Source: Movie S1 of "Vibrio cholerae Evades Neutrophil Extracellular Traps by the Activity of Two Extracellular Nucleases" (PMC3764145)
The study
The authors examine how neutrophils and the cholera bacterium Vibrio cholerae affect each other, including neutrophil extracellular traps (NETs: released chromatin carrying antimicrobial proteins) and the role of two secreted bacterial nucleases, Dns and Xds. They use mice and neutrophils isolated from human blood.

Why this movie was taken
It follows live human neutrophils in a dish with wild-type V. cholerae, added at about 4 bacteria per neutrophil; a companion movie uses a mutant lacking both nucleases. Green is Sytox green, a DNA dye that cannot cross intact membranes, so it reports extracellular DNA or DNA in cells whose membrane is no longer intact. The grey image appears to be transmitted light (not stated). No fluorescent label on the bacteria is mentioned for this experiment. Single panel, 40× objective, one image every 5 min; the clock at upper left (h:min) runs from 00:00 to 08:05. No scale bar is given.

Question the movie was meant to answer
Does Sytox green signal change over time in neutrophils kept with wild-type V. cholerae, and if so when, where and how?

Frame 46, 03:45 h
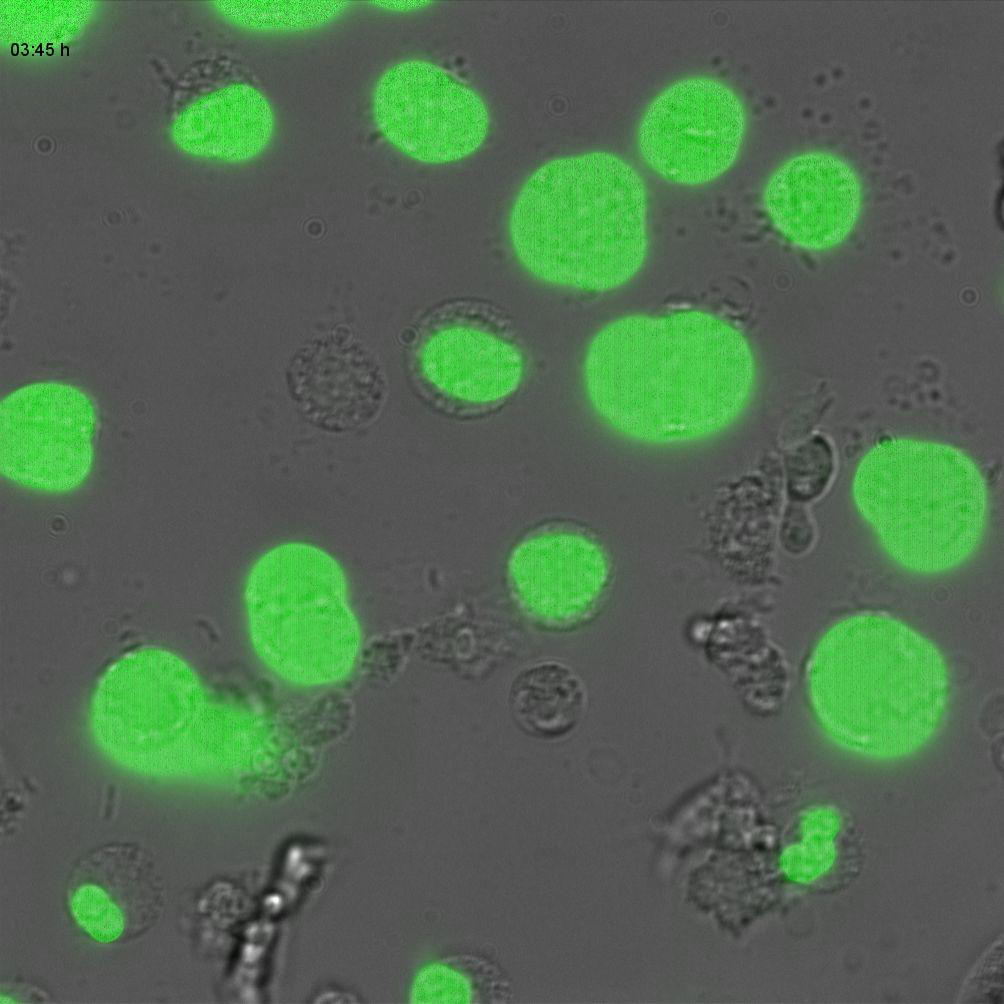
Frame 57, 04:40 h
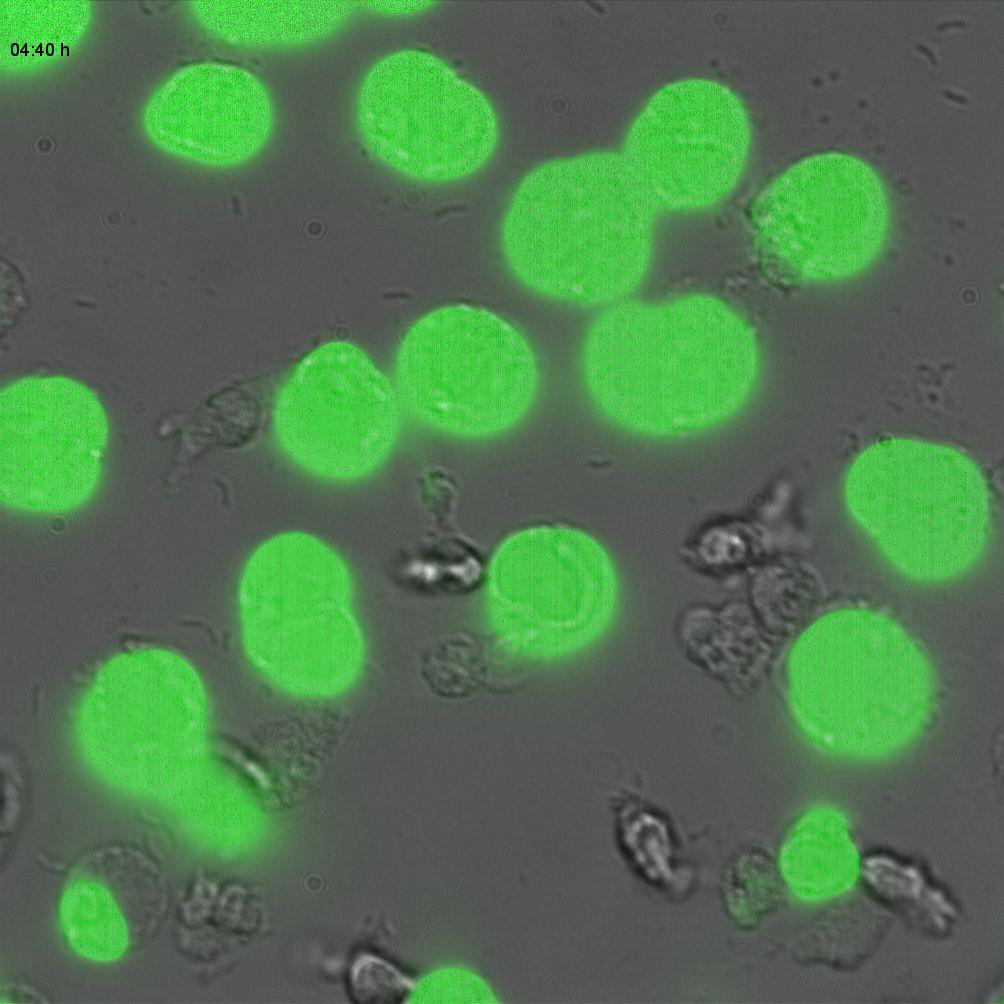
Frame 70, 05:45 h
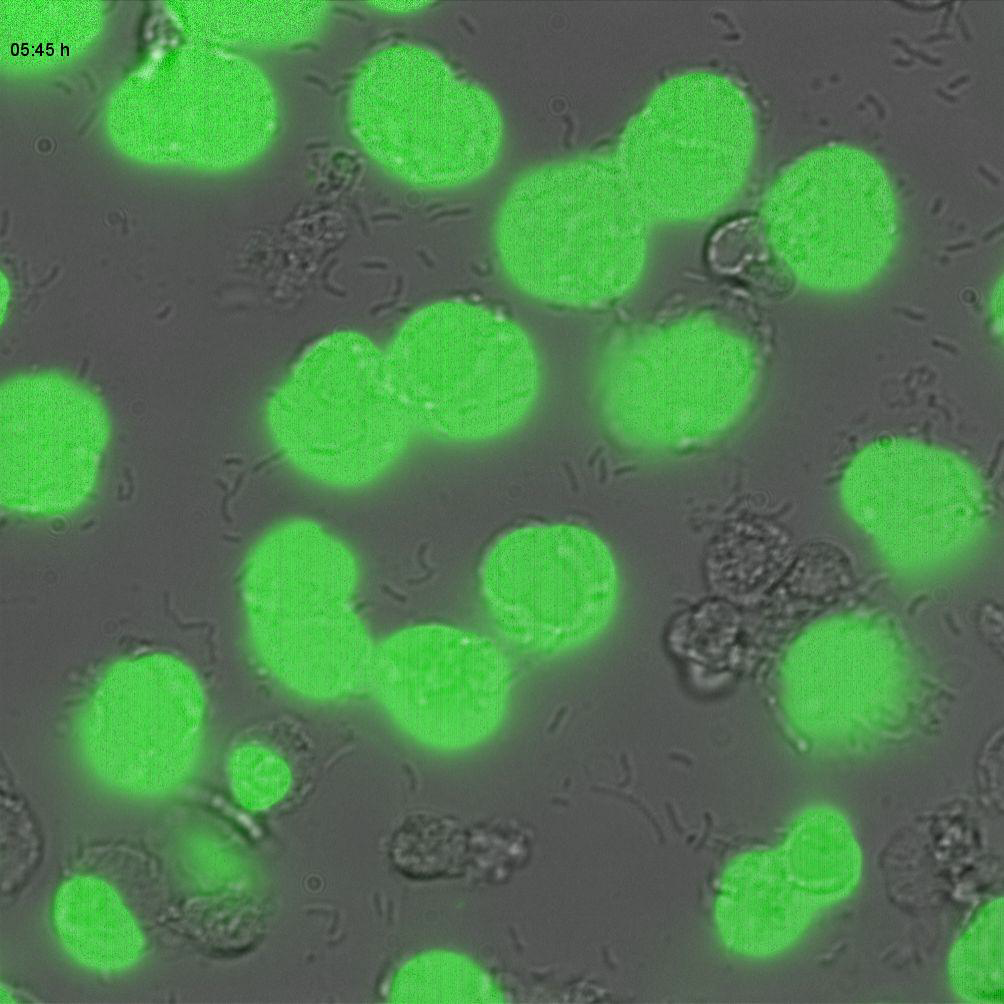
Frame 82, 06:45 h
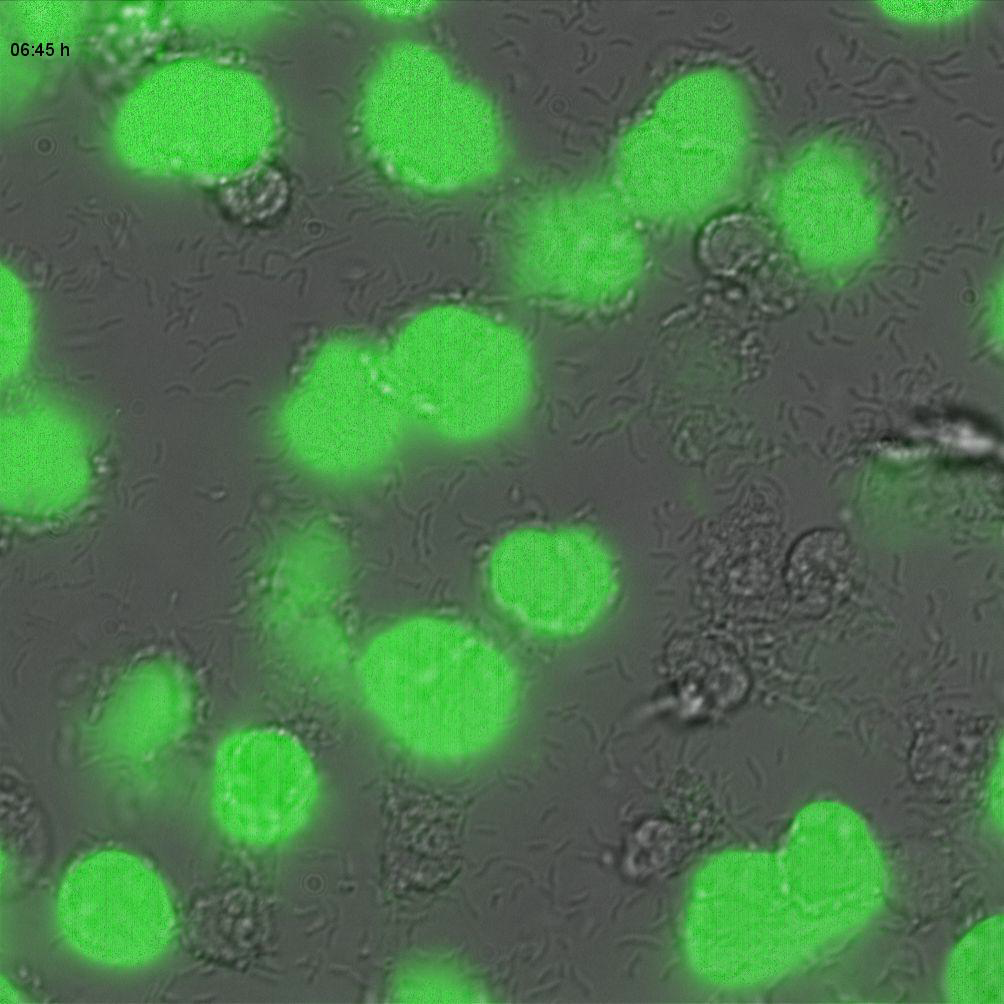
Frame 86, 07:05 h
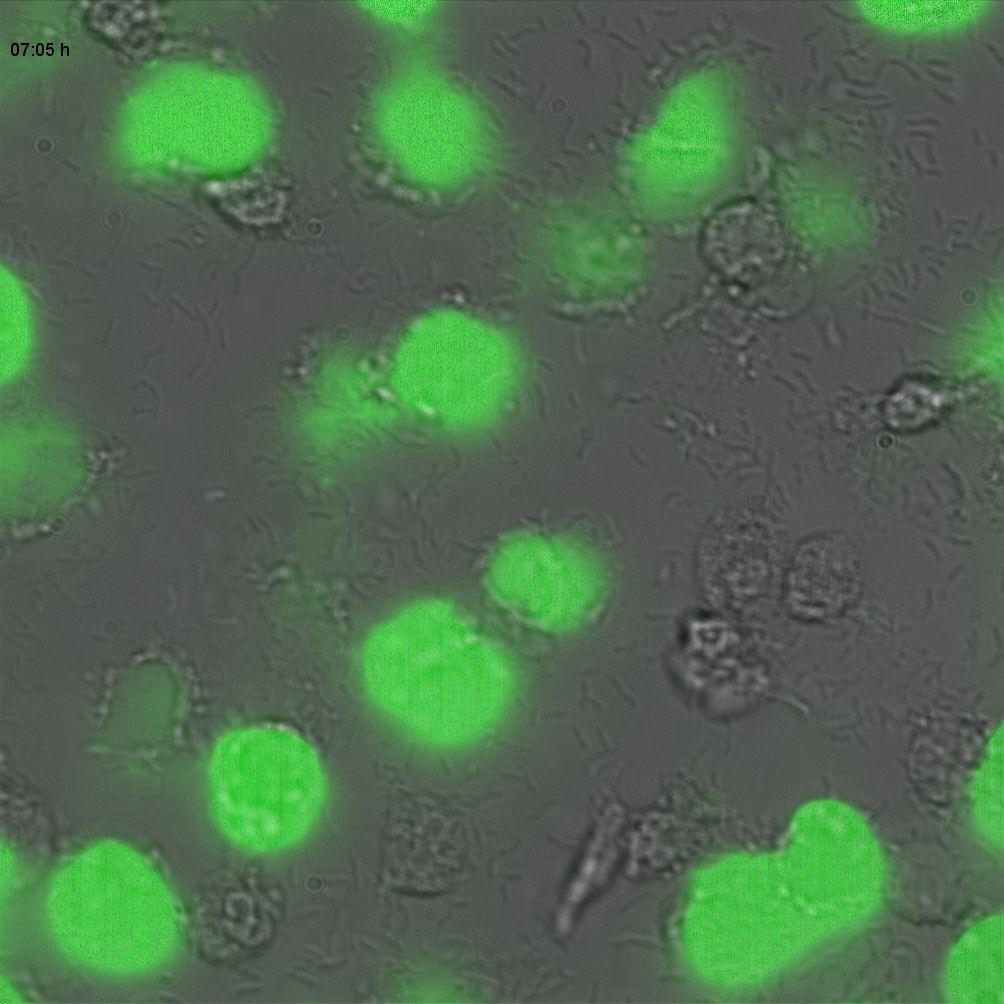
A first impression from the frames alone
Compact chromatin may resist removal: slow-swelling nuclei outlast cells stained at the same time or later. Seen: the lower-left and lower-right nuclei are already stained at about 03:25-03:40 but stay small and lobed past 04:40, swell only later, and are among the last to fade (07:35-08:05). Two cells that became smooth balls at about 03:40 and 04:00 fade earlier, by about 07:05. Exposure time alone therefore does not set the order of loss; the swollen state may matter. Established: nucleosome packing limits nuclease access to DNA. Inference: decondensation, by host protease, histone modification or simple unfolding after lysis, could license digestion by Dns and Xds. Position is a confound because both late masses lie low in the field, although a bottom-edge mass present by about 03:00 fades by about 07:05, which argues against a pure positional effect.

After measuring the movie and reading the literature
Slow-swelling neutrophil nuclei lose their DNA signal later
In one movie of dead human neutrophils with cholera bacteria, two nuclei that stayed compact after staining kept their DNA signal about 50 minutes longer than two that stained slightly later as full balls, but whether compact DNA resists the bacterial enzymes was not tested.

The decisive tests, unsaturated DNA measurement and a known nuclease dose on compact and relaxed nuclei, cannot be run on these movies, and the one control, bacteria lacking both nucleases, partly speaks against a nuclease-specific reading.

Human neutrophils kept with wild-type V. cholerae stain with Sytox green, swell into bright balls and go dark. Two nuclei, lower-left and lower-right, stain at 3:20 and 3:30 but stay small and lobed. Two others stain at 3:40 and 4:00 as full balls. The balls are gone by 7:05-7:10, the compact pair only by 7:55-8:00, in 4 of 4 pairings (close-ups). The lower-right 'pair' is in fact two touching cells; the one that stains almost two hours later is lost first.

Across 19 masses, loss follows staining time (rho 0.80) and, more closely, the time of swelling (rho 0.92), which still predicts loss after allowing for staining time and position (partial 0.75, p=0.0002). This leans on few cells: p=0.03 without the two named nuclei, p=0.08 without four late ones. Of 16 pairs in which the later-stained cell was lost first, swelling time explains 9 and not 7. The touching pair is among the 7, because the survivor had passed the swelling mark before its neighbour stained; its area is also hard to separate. So exposure alone does not set the order, but swelling time is not the whole rule.

The cause is untested. Without the two nucleases 0 of 15 masses were erased, against 18 of 19 with them, so erasure goes with the enzymes. Yet in the mutant 10 of 12 large balls dim late against 0 of 3 small ones, and the signal kept follows swelling time (rho 0.68, p=0.005). Compact DNA may therefore just look bright for longer, since the green channel is clipped, or large balls may disperse by themselves. Cells that fill at once may also have died differently.

The source paper describes whole-field appearance and loss with 'few remaining signals' and does not ask which cells persist (Fig. 3). That condensed chromatin resists DNase is established, by a similar dye-loss readout, in PMC4635527; swelling in NET release is described in PMC6138659. What is left as new is the order of loss among single neutrophils in one field.

Judgement: the observation is real in one movie; reduced nuclease access to compact chromatin is the leading but unproved reason (about 40%).

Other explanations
1. Display saturation and DNA density (about 30%): green is clipped (core about 120-140 in nearly every mass). If cells hold similar DNA, a small nucleus is denser and can lose more DNA before it looks dim; measured area also includes glow. For: clipping; size-linked dimming in the mutant. Against: O and P had grown before fading, and the fall from 90% to 50% of peak area takes 20-50 min in all 19 (O, P and S 35 min), with no slow tail. Not excluded.
2. Different deaths (about 15%, compatible with the main account): E, H, R and T fill as balls, so chromatin may already have been decondensed, with histones cut or modified, before the dye entered. For: two staining patterns. No marker to test it.
3. Position or local bacteria (about 10%): the first three losses (M, F, L) are on the right and most late survivors lie low. Against: x and y given swelling are not significant (p=0.71, 0.50), the swelling effect survives both, and T and O touch yet differ.
4. Exposure time only (about 5%): predicts most of the order (rho 0.80) but not E, H, R and T against O and P.
5. Focus or bleaching: the transmitted image stays sharp while balls vanish, and neighbours differ at one frame. Unlikely in S1; lifting out of focus was not excluded for the blurred balls in S2.

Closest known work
Nearest: PMC4635527 (opened, passages): condensed chromatin in fixed, permeabilised HL-1 cells resists DNase I, read by live dye loss. Same principle and similar readout; differs in cell, enzyme and cause of compaction. Left as new: the order of loss among single neutrophils in a live infection.
PMC6138659 (opened, passages): chromatin swelling drives NET release in single neutrophils; no nuclease loss in the passages read.
PMC9959986 (opened, passages): time-lapse digestion of artificial DNA-histone meshes compared with NETs; meshes resist more, and DNA density is named as a possible variable. Not bacteria, not single nuclei.
PMC9907214 (opened, passages): NETs in fibrin aggregates are protected from DNases; different scale.
PMC6746945 (opened, passages): Xds biochemistry; no compaction test in passages read.
PMC10002918 (opened, passages): NET degradation review; nothing on compaction found.
Ten searches gave no report of swelling time ordering single-neutrophil loss to bacterial nucleases; only open papers are indexed.

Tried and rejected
Area 60 or 90 min after onset alone does not predict loss (rho -0.06, -0.17), only after allowing for onset (partial -0.70). Peak area, x and y alone do not predict loss. Local bacterial texture: no correlation. Repeated frames: none. Threshold dependence: effect persists, weakest 0.42. The mutant as a clean negative control failed: its large balls also dim, and dimming follows swelling time. T/O as proof of the swelling rule: rejected, because O reached 1500 px before T stained. DNA content not measurable: green is clipped.

